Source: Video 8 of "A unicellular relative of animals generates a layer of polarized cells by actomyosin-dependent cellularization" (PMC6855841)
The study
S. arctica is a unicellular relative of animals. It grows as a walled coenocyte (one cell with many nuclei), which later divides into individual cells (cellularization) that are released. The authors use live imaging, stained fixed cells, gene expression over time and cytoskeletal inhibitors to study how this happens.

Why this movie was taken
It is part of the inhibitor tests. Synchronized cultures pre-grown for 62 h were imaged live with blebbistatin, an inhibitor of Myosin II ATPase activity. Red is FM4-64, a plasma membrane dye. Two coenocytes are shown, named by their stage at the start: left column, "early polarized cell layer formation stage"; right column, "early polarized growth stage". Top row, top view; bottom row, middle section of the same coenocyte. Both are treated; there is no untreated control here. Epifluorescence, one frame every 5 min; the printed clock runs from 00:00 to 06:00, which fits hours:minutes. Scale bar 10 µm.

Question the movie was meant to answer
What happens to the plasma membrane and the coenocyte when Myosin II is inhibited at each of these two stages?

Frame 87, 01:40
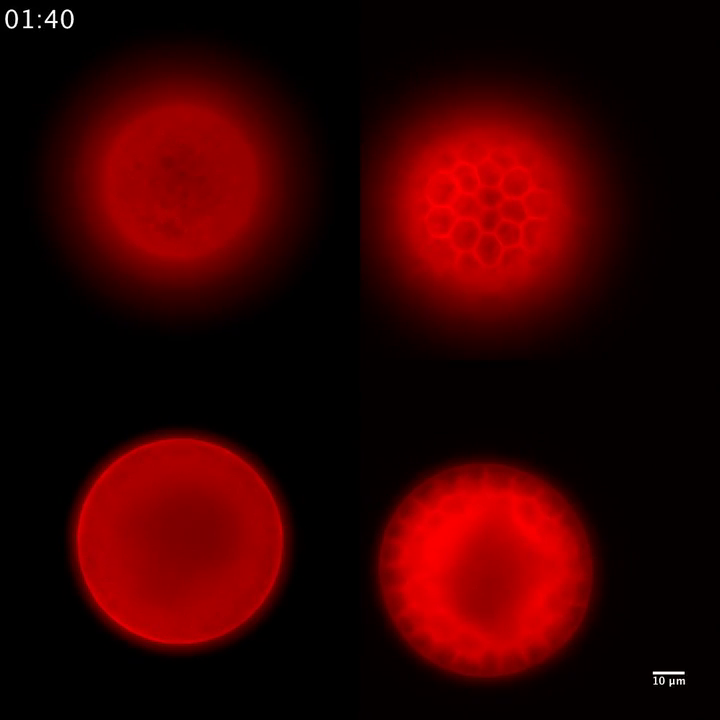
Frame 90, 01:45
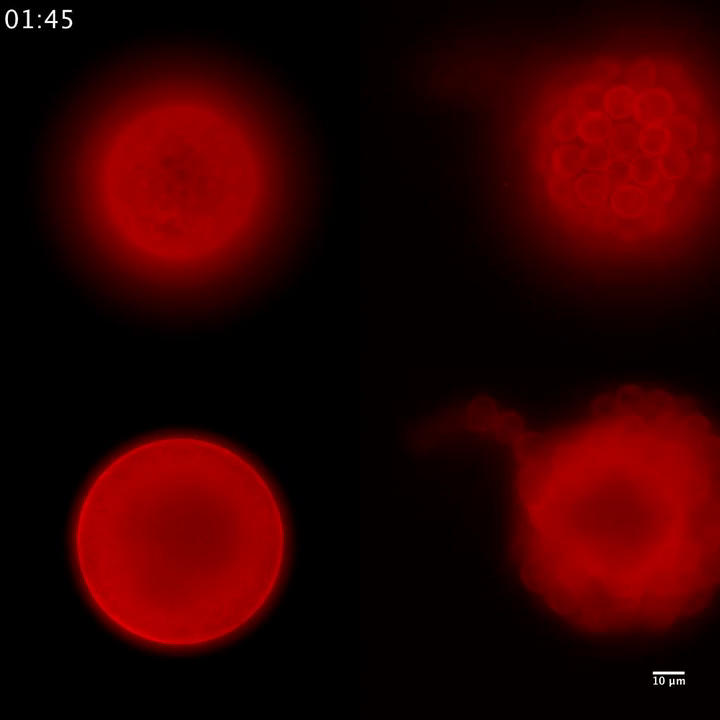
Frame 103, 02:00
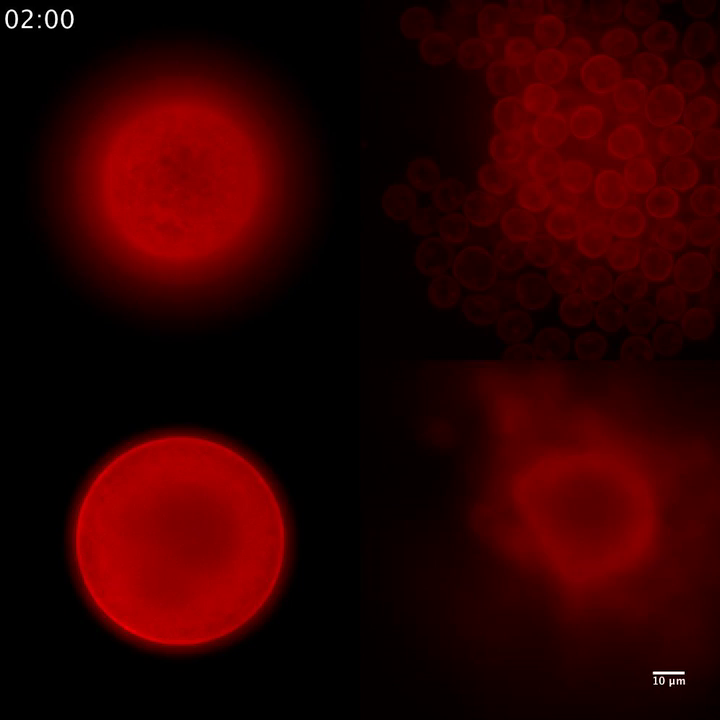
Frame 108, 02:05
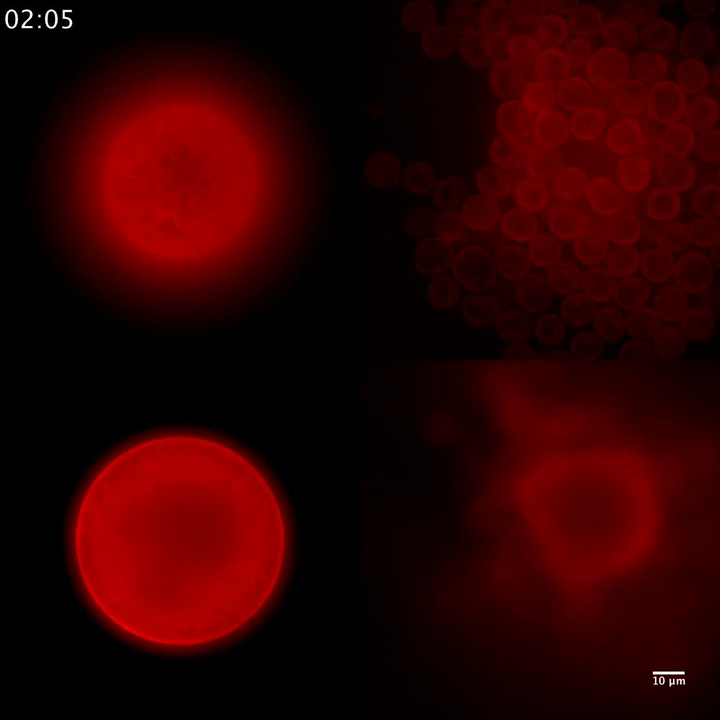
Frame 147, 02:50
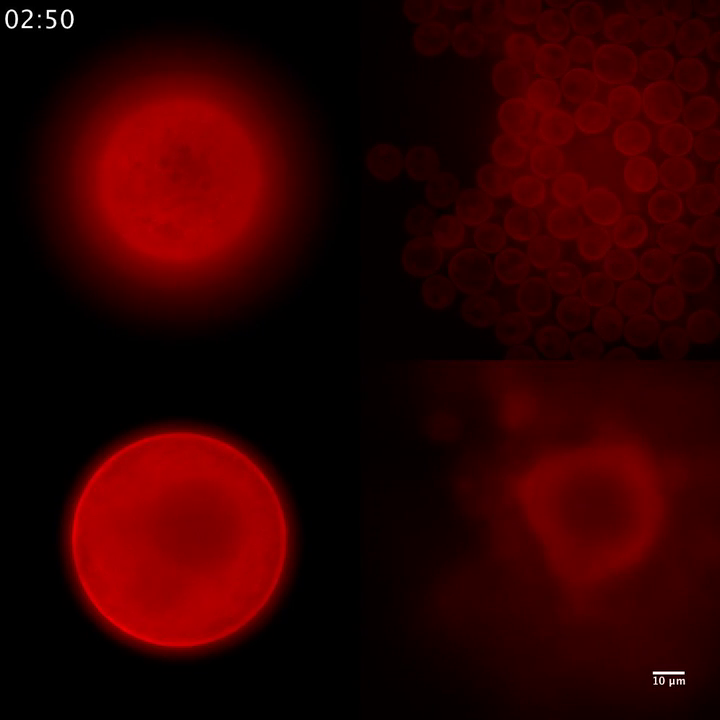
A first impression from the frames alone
A large vacuole-like core survives cellularization as one residual body that is not shared among the released cells. Seen: the dim core (about 28 µm) before opening is followed by a coherent body about 40 µm wide with a dim centre. It persists for four hours while all surrounding cells round up. Its band is smooth and shows no scalloped cell outlines or internal walls. In the other plane, the cells leave a gap roughly aligned with it. Inference: furrows may stop at a central vacuole with its cytoplasmic shell, leaving a residual body like those left in some other organisms that divide a coenocyte peripherally. A rough volume budget fits: about 20 polygons in a 40 µm patch scale to roughly 200 over the surface, and 200 cells of 10 µm fill approximately the volume outside a 40 µm body. So one cell per surface polygon would suffice, with the core left undivided. Whether this is normal or caused by blebbistatin stalling closure is unknown. A hollow shell of cells remains the main alternative.

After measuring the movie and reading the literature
Blocked division leaves one big central body
In the one cell filmed, blocking myosin II partway through its division into many cells was followed by release of many small cells and one large dim-centred body that stayed for four hours, which the authors already report as a 'central big cell'.

What could not be tested comes first. The movie has no z-stack, no nuclear or wall stain and no same-stage untreated coenocyte, and only one coenocyte opens (1 of 1). Whether the central body is a single undivided cell, and whether the drug causes it, is therefore inferred.

What is seen is sound. Sphaeroforma arctica normally divides by furrows that grow inward until the central cavity is filled, after which the cells 'flip', detach and are released. In the coenocyte given blebbistatin at early polarized growth, the cell swells from 62 to 67 µm with a dim core about 25 µm wide, then opens within one 5-min step at 01:45. A closed bright band around a dim centre remains, about 44-46 µm across by a blurred outline, and stays almost still to 06:00. At fixed thresholds its size is constant and its outline becomes only slightly rounder. The inner radius is close to that of the core before opening, and a gap in the cell layer lies over it.

Is it one body or a ball of cells? No cell outlines are visible in the unwrapped band, whereas they are at the rim of the intact coenocyte. But a simulated hollow ball of blurred cells gives nearly the same small-scale contrast (1.4-2.0% in focus against 1.1-1.5% measured; lower when defocused), so this test does not settle it. The simulated ball has a brighter centre than the real body, but that depends on assumed blur. I hold the single body at about 65% and the ball of cells at about 28%.

Is it drug-specific? A dim core is also present before release in the Video 7 DMSO coenocyte, so the core is ordinary. By eye no such ring follows release there (1 of 1) or in two MBC coenocytes; a ring search agrees for frames 254-330 but gives a low score at frame 390, probably a gap between objects. A bright 9 µm spot remains in DMSO and could be debris.

The source paper already reports the finding. Figure 6-figure supplement 1C outlines this body in this coenocyte, and the legend says that 'a central big cell is released along several small cells due to incomplete polarized growth and absence of flip'; the text cites Video 8 for cells of different sizes. Calling the core a vacuole is unsupported; the paper calls it a cavity. What is left as new is four more hours of persistence and a few measurements. Passages of four other papers did not describe it.

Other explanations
1) Hollow ball of cells that did not disperse, blurred. For: band about 9-12 µm thick, near one cell diameter; untreated cells also surround a dim core before release; simulated blurred balls have almost the same band texture. Against: visible scallops absent while other cells in this plane are outlined; simulated balls have a brighter centre (centre/peak 0.83-0.97) than the body (0.66-0.74), though this depends on the assumed blur and background and would also affect a single thick shell. About 28%. 2) Out-of-focus glow of the cell pile. Against: fixed in place, sharper and brighter (peak 111-120, background 64-66). About 4%. 3) A residual body left at every release. For: a bright spot about 9 µm in Video 7 DMSO and a single larger bright body in Video 6 DMSO. Against: neither has this size or a dim centre; dead cell or debris fits; the paper says the cavity is filled before flip. About 3%. 'Vacuole' is untested: FM4-64 dimness cannot separate vacuole, cavity and cytoplasm.

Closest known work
Nearest: PMC6855841 (source, opened): same coenocyte, same body, same explanation. Left as new: only measurements and the extra four hours. PMC13710129 (opened, passages): S. arctica furrows normally converge at the centre; no match for residual, cavity, central cell or blebbistatin. PMC8963540 (opened, passages): normal release in this species, no such body in what was read. PMC11974727 (opened, passages): blebbistatin stops chytrid cellularization at early stages. PMC4958320 (opened, passages): basal closure in Drosophila by actomyosin rings; different organism. PMC6485759 (abstract only, not opened): myosin-dependent residual bodies in worm spermatids.

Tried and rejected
Band texture as proof of a single body: dropped, because the simulated hollow ball gives similar contrast. Shrinkage from 45.7 to 43.6 µm: dropped, absent at fixed threshold. Clear rounding: reduced to a small late rise. Volume and cell-number budget: not drawn; Hough counts (121-132) include false circles and a cropped field. Eighteen polygons found in the top patch at frame 88, spacing 7.3 µm, near the reader's 20, but not extrapolated. Ring search: main 0.76-0.80 against DMSO 0.87-0.96 (frames 254-330), but DMSO frame 390 gives 0.71 beside neighbouring coenocytes, probably a gap; weak evidence, and the one result that speaks against absence in DMSO. Video 6 blebbistatin: concentric-ring and swelling coenocytes, one near a granular clump; brightfield, drug added at an earlier stage, not counted.

